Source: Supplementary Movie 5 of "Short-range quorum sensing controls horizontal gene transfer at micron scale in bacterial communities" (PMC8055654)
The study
The authors grow two Bacillus subtilis genotypes together as a monolayer in microfluidic chambers, one that makes a quorum-sensing signal and one that can only receive it, and measure how reporter expression depends on distance from the producers.

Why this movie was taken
It covers the RapI-PhrI system of the mobile element ICEBs1, in a regulatory-only version with a minimal set of signalling genes. Producers carry constitutive BFP (shown in cyan); receivers carry constitutive RFP (red). Both genotypes carry a YFP reporter (yellow) of the xis promoter, which indicates induction of conjugation; the signal represses this reporter. Panels, top to bottom, show the same chamber: BFP and RFP; BFP and YFP; YFP alone. The chamber is 100 × 60 × 0.83 µm and opens on one side into a channel of flowing medium, where cells can wash out. Cells grow at 37 °C. The printed clock runs from 0 h to 18 h 45 min; no scale bar.

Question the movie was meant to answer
Where in the chamber is the YFP reporter on or off relative to the producer cells, and how does this pattern behave as the cell groups grow and move?

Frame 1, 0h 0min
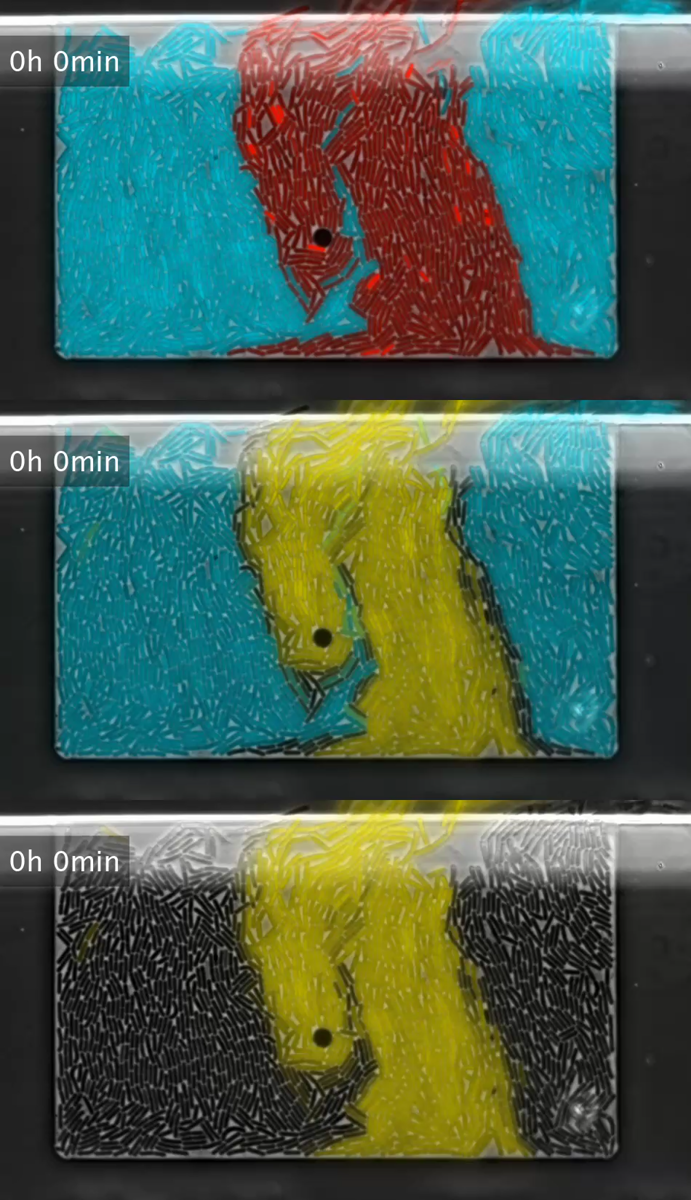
This is a one-cell-thick community of *B. subtilis* in which neighbours communicate through the secreted peptide PhrI. In ICEBs1, RapI promotes destruction of the repressor ImmR by the protease ImmA, which frees the xis promoter and commits the element to excision and transfer. PhrI, imported through the Opp permease, inhibits RapI, so a cell surrounded by carriers of the element stays off. Here producers make PhrI and receivers only sense it, so YFP reports where too little peptide arrives. The movie tests how far the signal reaches while growth pushes cells toward the open side.

The chamber is already packed and the pattern established. Producers fill both flanks and are almost all YFP-dark, consistent with repression by their own and their neighbours' peptide. Receivers form two columns with YFP on throughout their interiors, but their edges are dark or dim for about one to a few cells. The narrow receiver tip near the round post and the thin tails along the back wall, close to producers, are also off. Effective signalling therefore spans only a few cell widths, probably because dense cells take up the peptide as it diffuses. A thin producer strand between the columns appears partly YFP-positive near the opening, perhaps because so few producers there, beside peptide-consuming receivers, supply too little PhrI.

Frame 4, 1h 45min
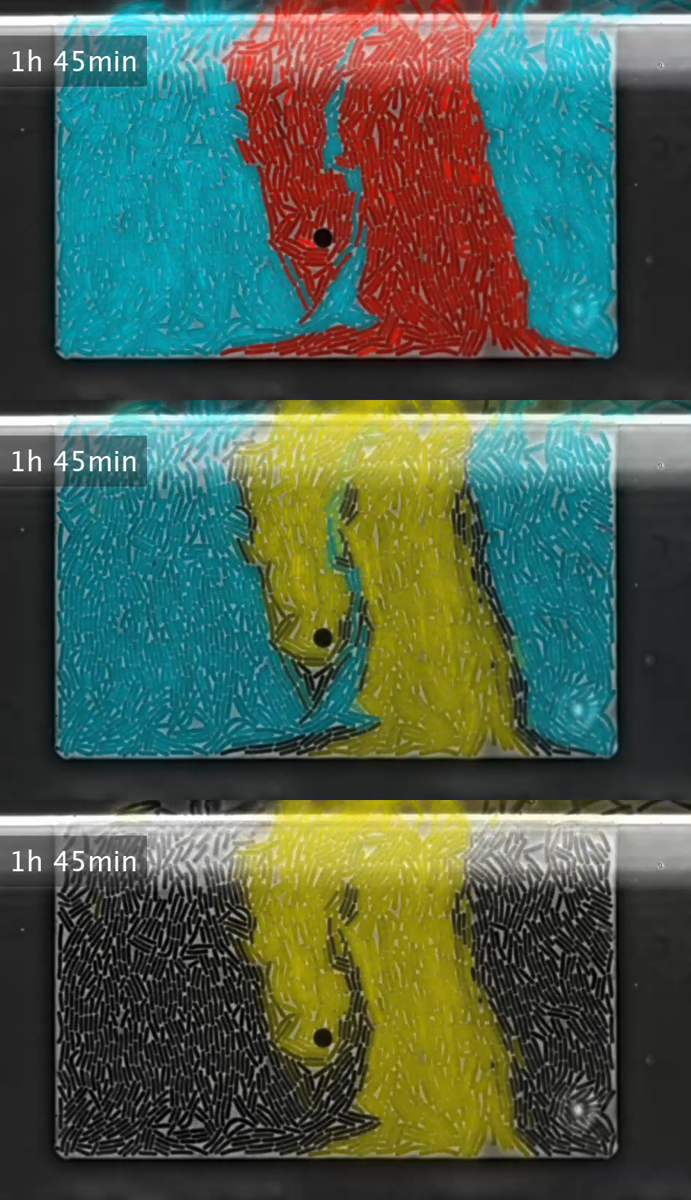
The community grows and flows while its signalling pattern stays nearly fixed. Growth and sliding close the gaps near the opening within the first 15 minutes, and surplus cells spill into the channel. The printed hour runs ahead at :30 and :45, so only about 45 minutes have probably passed. Receivers move outward at roughly 2 µm per hour near the back wall and 10–12 µm per hour near the opening. That gradient corresponds to one doubling in about 2–3 hours, so most cells have not yet divided and only the outermost 8 µm or so has been replaced. Receiver interiors remain YFP-on and their producer-facing edges remain dark. The interval is too short to show that local PhrI supply resets expression, but any growth in the dark edge has not been accompanied by new YFP, as sustained repression would predict.

The receivers along the back wall agree: their tail beneath the left producers thickens slightly but stays off, still close to the source. Between the columns, a small pocket of receivers beside the thin producer strand is dark by 15 minutes and remains so, so even a few producers can repress immediate neighbours. The strand itself still carries some YFP toward the opening, consistent with marginal peptide levels there.

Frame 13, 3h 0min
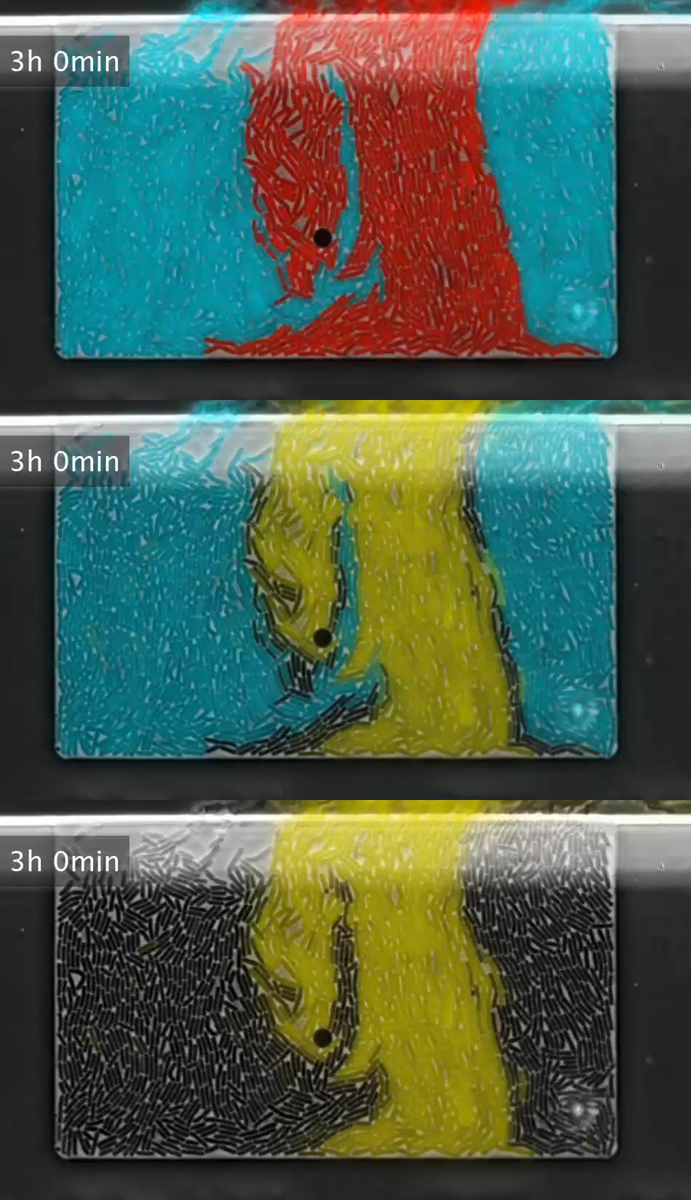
Growth is now deforming the borders between the two genotypes over about 2 h 15 min, allowing for the printed hour running ahead, and PhrI repression mostly follows the new borders. Below the post, expanding producers split the narrow receiver tip into small clusters. All of these stay YFP-dark, as expected for cells with producers on several sides. The back-wall receivers thicken into a wedge: the layer facing the producers is off, while receivers closer to the wall at its broad end are on. This refines my earlier description of the tail as simply off.

The match has exceptions. A few dark receivers now lie inside the left column, probably former edge cells rotated inward that have not yet accumulated YFP. A receiver tongue between the producer strand and wedge remains YFP-on, perhaps through carry-over of stable YFP, which growth at this pace could dilute by only about half. The strand's upper cells have mostly lost YFP, either through stronger repression or washout of the positive cells.

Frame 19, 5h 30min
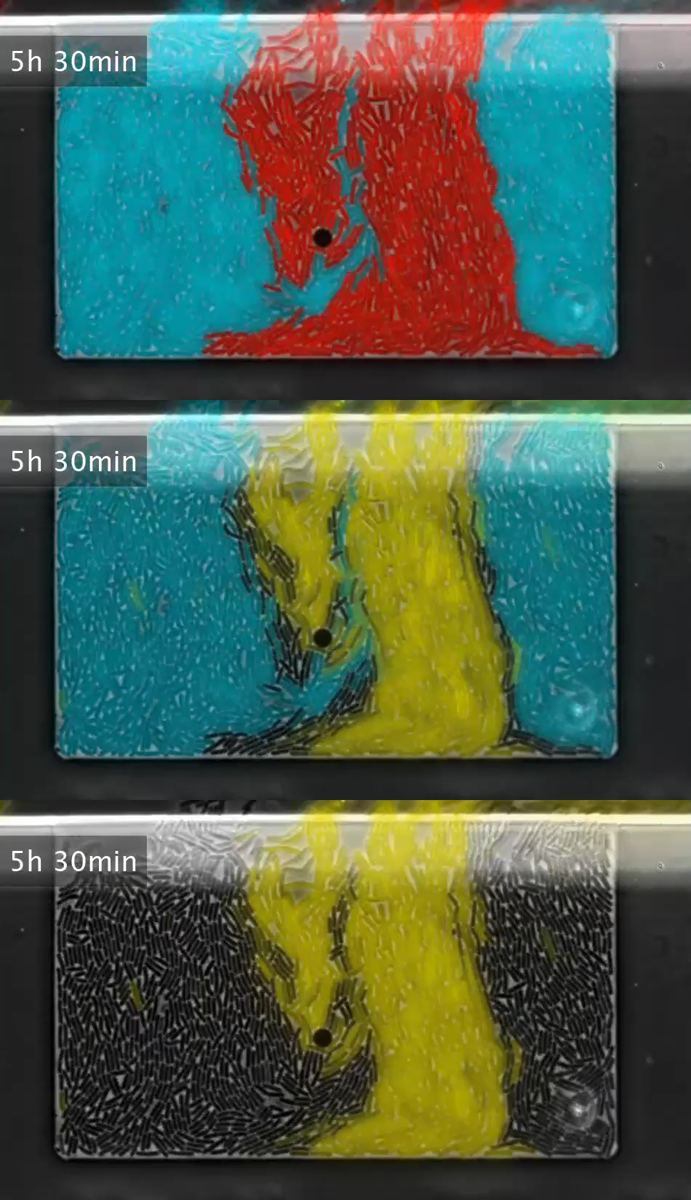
Growth keeps stretching the receiver groups over about 1.5 h, and the repressed zone on the left column's producer-facing flank widens. The dark cells I took for recently displaced edge cells stay off and become an oblique file beside the dark fringe, so the YFP-on core now tapers toward the post. Sustained repression and growth of a dark lineage could explain this better than slow YFP accumulation alone.

The receiver tongue is pushed against the post and remains YFP-on despite nearby producers. Stable YFP could contribute, but its neighbours may also draw down PhrI. The lower producer strand, squeezed between receivers, now carries some YFP, consistent with receivers depleting its peptide. The wedge keeps its dark producer-facing layer, so the few-cell signalling range largely holds. Near the opening, receivers separate into looser streams, probably as cells wash out.

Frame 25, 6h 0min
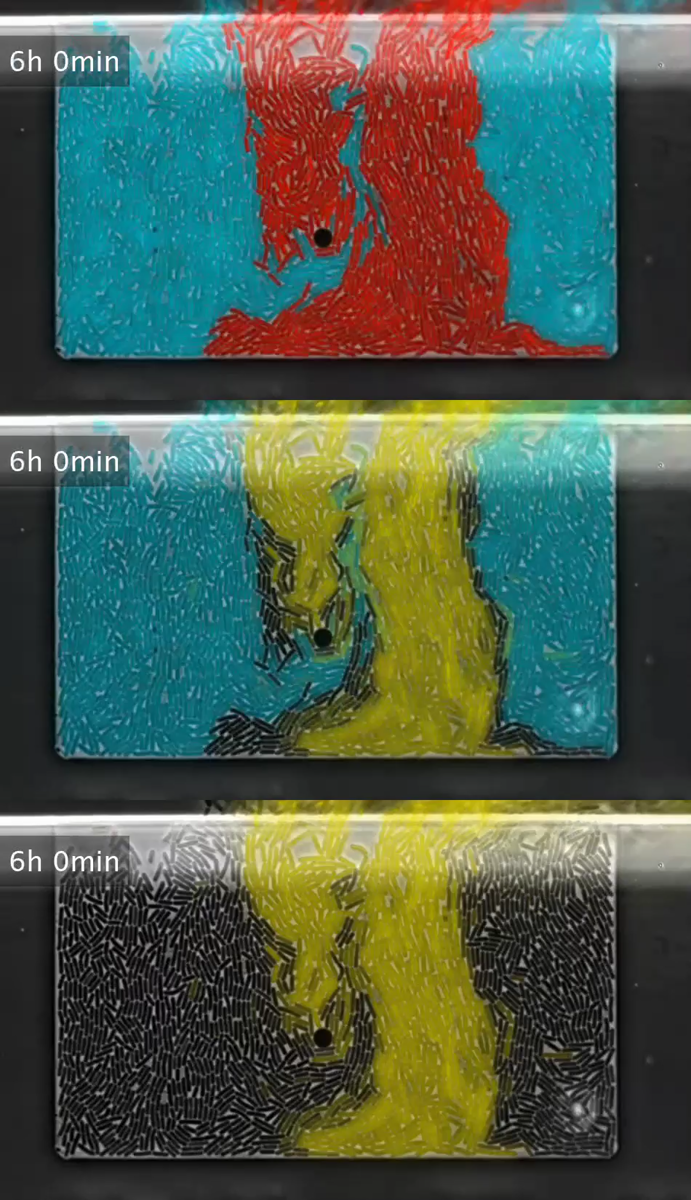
Growth sharpens the contrast between repressed and induced receivers over about 1.5 h. The back-wall wedge's tip, still wrapped by producers, thickens into a cluster several cells deep that stays YFP-dark, while receivers nearer the right column's base remain on. Beside the post, dark receivers occupy more of the left column's flank, narrowing its YFP-on core. Both suggest that PhrI supply keeps preventing new YFP synthesis as dark cells grow. The tongue beside the post now looks mixed. Its brightest cells have dimmed by only about a fifth, as expected from dilution at the roughly 3 h doubling seen here, so the dark cells among them are mostly receivers from the neighbouring dark pocket pushed in alongside.

Toward the opening the pattern reverses. A gap opens beside the left column, then producers refill it, but the receivers there are now YFP-on up to the border. Dark edge cells probably moved out, and flowing medium may also dilute PhrI. The breaking producer strand carries more YFP, as expected if its few cells supply too little peptide, although small dark receiver groups persist beside it.

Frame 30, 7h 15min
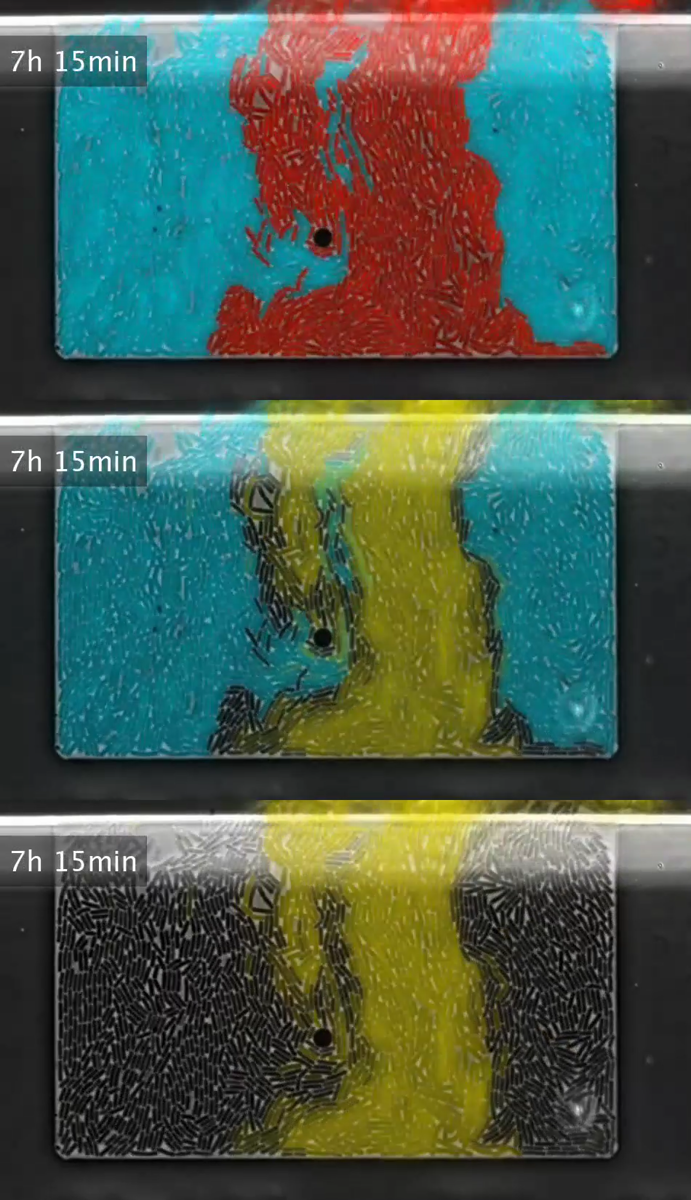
Growth carries repressed receivers toward the opening over 1 h 15 min, so the left column's YFP-on core thins to a narrow file between dark receivers on one side and a dark zone of producers and receivers on the other. The dark fringe now reaches close to the opening again, so the loss of dark edge cells there that I noted at 6 h was temporary.

The producer strand moves outward too. Its YFP-positive cells shift up to the opening and mostly dark producer files take their place, probably displaced from the more strongly signalled region below. The tongue beside the post is now largely dim or dark. Growth at this pace would dilute YFP by only about a fifth in this interval, so dark files pushed in from the sides probably add to the effect.

The back-wall wedge does the opposite. As it thickens, faintly YFP-positive receivers extend toward its dark tip. Its wall-side cells may now lie far enough from producers for PhrI to fall and xis to switch on, although pushing of YFP-on cells could contribute.

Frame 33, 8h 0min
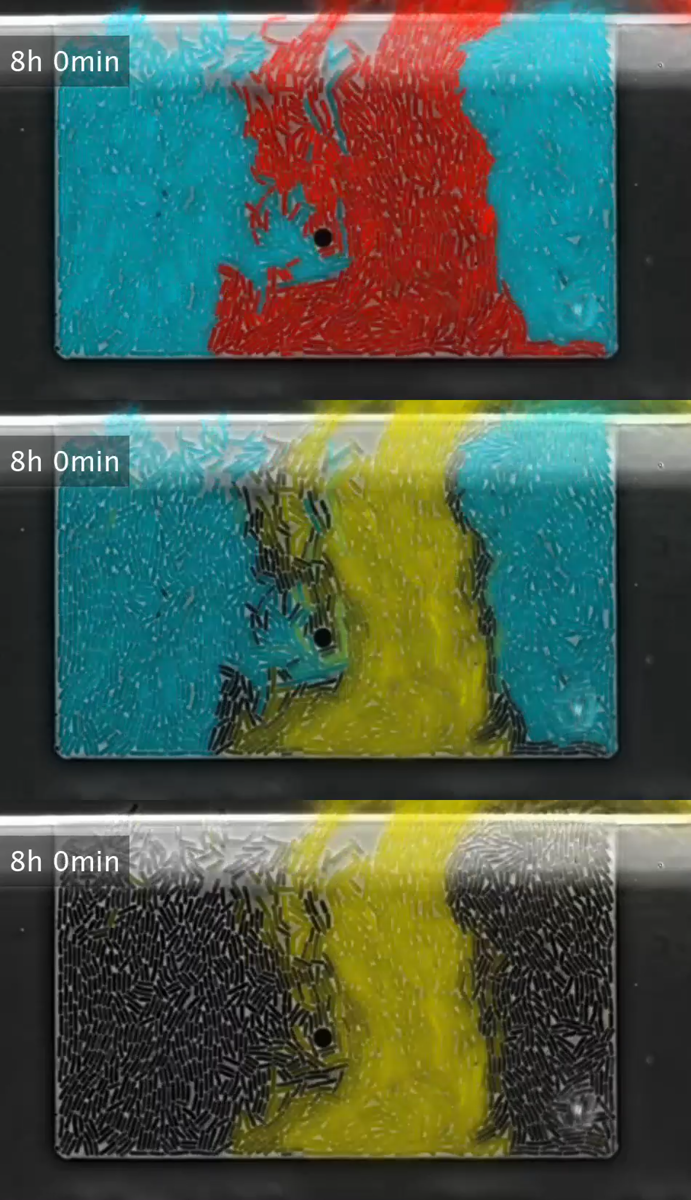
The community purges most of the producer strand between the columns over what is probably 45 minutes. Growth from below carries its cells out through the opening, leaving only a few producers among a shrinking file of dark receivers. As this PhrI source dwindles, the YFP-on interior of the right column bulges into the space and almost meets the left column's core. Outward pushing of already induced cells probably explains most of this, since the shift is fast; loss of local repression may add to it.

The left column goes the other way. Its YFP-on core breaks into a patchwork of bright, dim and dark receivers as producers advance beside the post. With cells doubling in roughly 4 h, growth can dilute YFP by little more than a tenth in this time, so most of the patchwork must come from dark and bright files being shuffled together in a group now too thin to shield its centre.

On the wedge, weakly YFP-positive receivers sit close to producers, so repression there looks graded, or they were recently pushed outward. The tip and the right flank's narrow fringe stay dark. A few producers along the post still carry YFP, consistent with marginal peptide beside consuming receivers.

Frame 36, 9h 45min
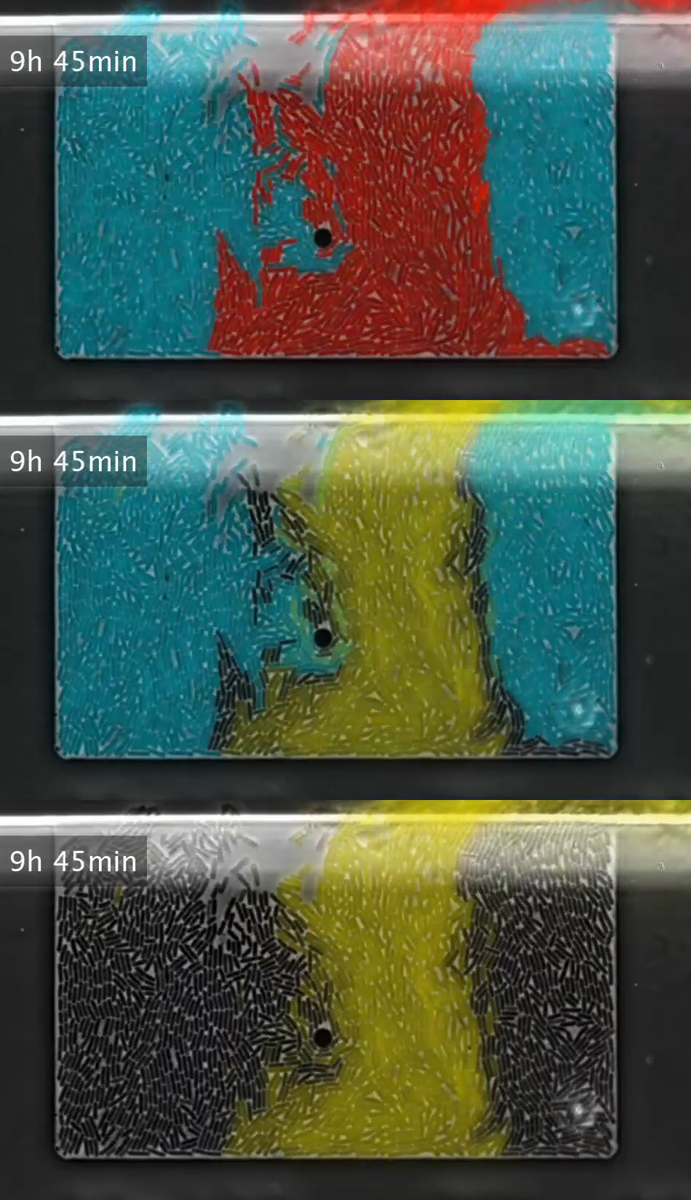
Over what is probably another 45 minutes, growth from below dismantles the left receiver column. Advancing producers break it into short files, and nearly all of these receivers are now YFP-dark or dim. Loss of YFP-on cells through the opening, leaving already dark files behind, probably explains most of this, because growth can dilute YFP by little more than a tenth in this time. Washout is abrupt: most loose cells beside the right column's mouth disappear in the final 15 minutes, leaving a gap. The right column stays YFP-on up to that gap, as expected where no producers adjoin it.

The wedge now suggests that the size of the producer group matters. Its flank against the large left population remains dark several cells deep, and repressed cells grow out into a spike. The small producer arm below the post darkens a layer only one or two receivers deep beneath its post side, and YFP-positive receivers touch its outer part. Those few producers, beside many peptide-consuming receivers, probably supply too little PhrI to reach further, though displaced YFP-on cells could contribute. Producers hugging the post still carry YFP, consistent with this. The right flank keeps its narrow dark fringe.

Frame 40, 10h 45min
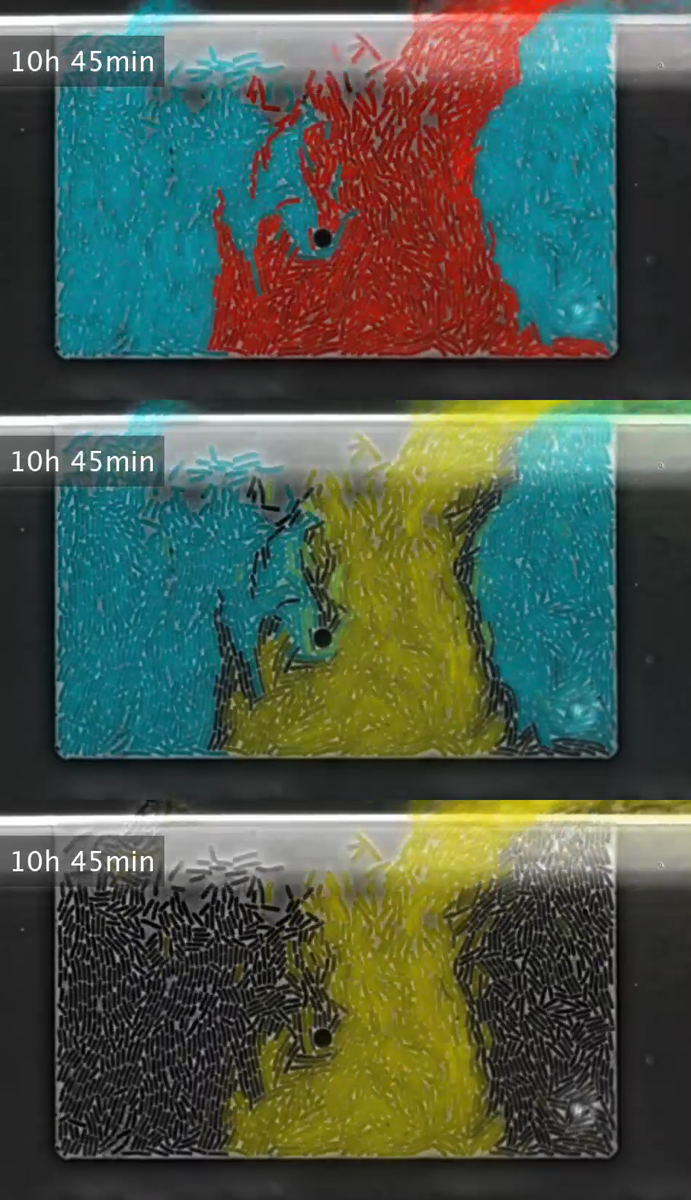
Cells are leaving at the open side faster than growth replaces them, so the community's front retreats over what is probably 1 h. The gap beside the right column widens stepwise: the column's mouth splits, its left half is stripped away, then the left producers thin too. Channel flow probably peels off cells that have lost their packed neighbours. The remaining receivers leave in a stream bent toward the right producers, carrying the dark fringe with it. Receivers facing the gap stay YFP-on, as expected where PhrI is scarce and readily washed away.

Deeper in the chamber, the wedge grows through the small producer arm and joins the formerly isolated receiver cluster. YFP-on receivers fill most of this new finger while its tip remains dark, so it was probably built by pushing induced cells outward. The spike against the large left population stays dark. A few dark receivers also still line the producers curled under the post, so even this remnant can repress immediate neighbours.

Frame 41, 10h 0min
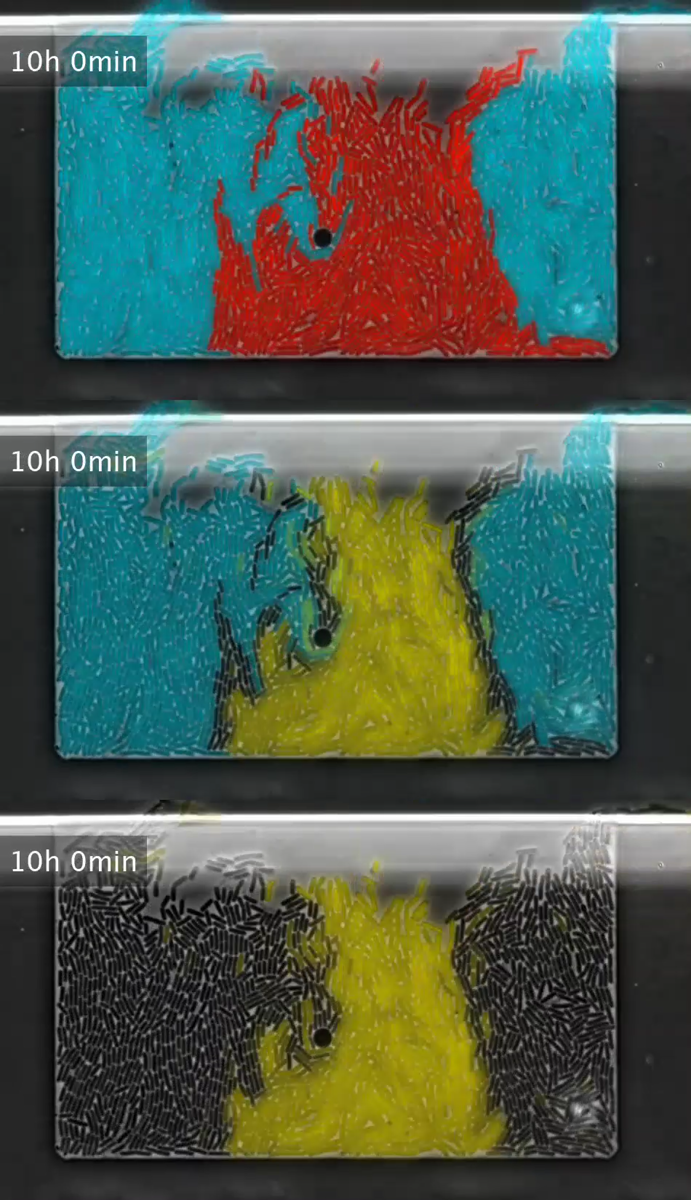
Washout now acts in a burst: the bent receiver stream leading into the channel is stripped away within what is probably only 15 minutes, since the hour rounding puts the last frame at about 9 h 45 min. The right producers also lose their outermost cells. A ragged receiver front remains, still YFP-on where it faces medium. Dark fringe receivers, by contrast, still line the producer flank out to the gap. Losing the stream therefore did not visibly reset either state, though 15 minutes is short for YFP to build up or dilute.

Deeper in the chamber the pattern holds while growth pushes cells outward by roughly a cell length or less. The dark spike, the YFP-on finger and the dark corner tail persist. A few YFP-positive producers move with the right border, yet adjacent receivers are dark. Peptide depletion by receivers therefore cannot alone explain YFP in producers, as I suggested earlier; inherited stable YFP or cell-to-cell differences may contribute.

